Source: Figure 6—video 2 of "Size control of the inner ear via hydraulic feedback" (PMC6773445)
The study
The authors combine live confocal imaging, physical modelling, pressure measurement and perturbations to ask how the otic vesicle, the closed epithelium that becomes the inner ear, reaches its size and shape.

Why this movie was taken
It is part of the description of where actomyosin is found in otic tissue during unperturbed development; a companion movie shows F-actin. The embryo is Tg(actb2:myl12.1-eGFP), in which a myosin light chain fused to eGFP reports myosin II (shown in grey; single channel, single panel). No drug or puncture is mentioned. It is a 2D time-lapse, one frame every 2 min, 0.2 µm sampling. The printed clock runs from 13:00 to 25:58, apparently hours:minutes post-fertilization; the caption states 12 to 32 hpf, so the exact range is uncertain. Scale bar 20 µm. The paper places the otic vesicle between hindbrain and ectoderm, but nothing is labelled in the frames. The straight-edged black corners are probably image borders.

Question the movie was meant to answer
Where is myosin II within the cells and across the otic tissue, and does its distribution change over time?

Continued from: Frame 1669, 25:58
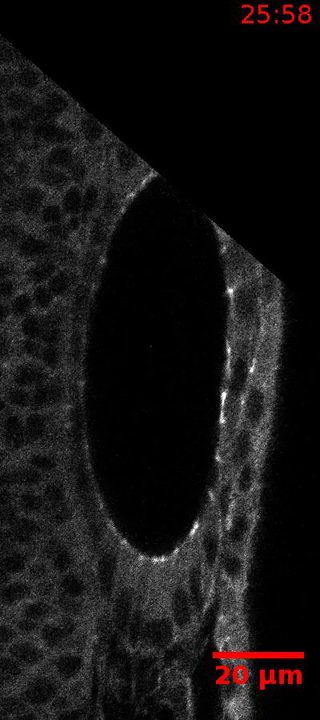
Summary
The otic epithelium polarizes, opens apical cavities and joins them into one fluid-filled lumen, with myosin II marking the apical face throughout. At 13:00 myosin is scattered among unordered cells beside the hindbrain. By 15:20–16:58 it gathers in two clusters where cell tips converge. A slit is recognizable as a lumen by 18:08, and two cavities are visible at 18:28. Apposed apices part along the midline at 19:10–19:42. A last myosin-rich partition, reduced to a clump on fine strands by 20:24, is gone at 20:26, leaving one cavity about 72 µm long by 20:56. It measures about 74 by 20 µm at 22:02 and 85 by 32 µm around 25:46, with widening slowing late. Fluid entry probably drives expansion while apical actomyosin resists it, but neither pressure nor force is measured here. The hindbrain-side wall thins and the ends stay taller. Cells keep dividing beside the lumen, several with myosin rings that close on the apical surface within minutes. Section changes at 18:28, 22:02 and 23:02 (perhaps another embryo at the first two) limit exact growth rates.

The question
The movie answers location clearly and change over time partly. Myosin II is diffuse in the cytoplasm, excluded from nuclei, and enriched at the cortex. It moves from scattered contacts (13:00) to apical clusters (15:20–16:58), then to a lumen lining (18:08) that becomes spaced, junction-like beads (20:10, 22:02). A weaker basal outline also persists through much of the movie, clear at 18:08–22:02. From about 20:56 apical myosin is heavier on the ectodermal side. Between 23:02 and 24:40 the hindbrain-side lining fades by about a third relative to the hindbrain signal, while the ectodermal side does not; by 25:46 the ectodermal lining weakens only in its middle stretch. Late dimming may be dilution, lower tension or drift and focus, so loss of motor is unproven. Dividing cells add a brief, local pattern of rings and apical patches. One plane and no F-actin or membrane marker prevent measuring true amounts.

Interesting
1. Lumen fusion. Myosin condenses in the last partition by 20:10, and the remaining clump and strands vanish between 20:24 and 20:26 while the surrounding tissue hardly moves. Contractile retraction may help join the lumens, or pressure may simply part the apices. I am confident of the merger and its abruptness, less so of myosin's role. Fast volumetric imaging, with local ablation or myosin inhibition, would test it.

2. Unequal walls. The ectodermal lining keeps stronger myosin while the hindbrain-side wall thins. Wall tension or stretch may differ. The asymmetry recurs across section changes, so I am fairly confident of it, but not of its cause. Normalizing to a membrane marker, laser-cutting junctions on both sides and tracking apical areas would help.

3. Division at the lumen. Rounded cells are replaced by myosin rings that brighten, shrink and end as patches on the lumen surface (19:36–19:44, 19:54–20:00, 21:50–21:56, 22:54–23:00, 24:26–24:30), and one cell is notched from its basal side before two daughters appear (18:52–19:00). Furrows probably cut from base to apex, which could keep the lining sealed while daughters share the apical surface. I am fairly confident that these are cytokinetic rings, since the pattern repeats, but daughters are rarely resolved. The spurs and clumps that shrink at 22:02–22:48 are different and may be narrowed apices or folds. Nuclear and membrane labels in 3D would separate the two, and blocking division would show which apical myosin depends on mitosis.

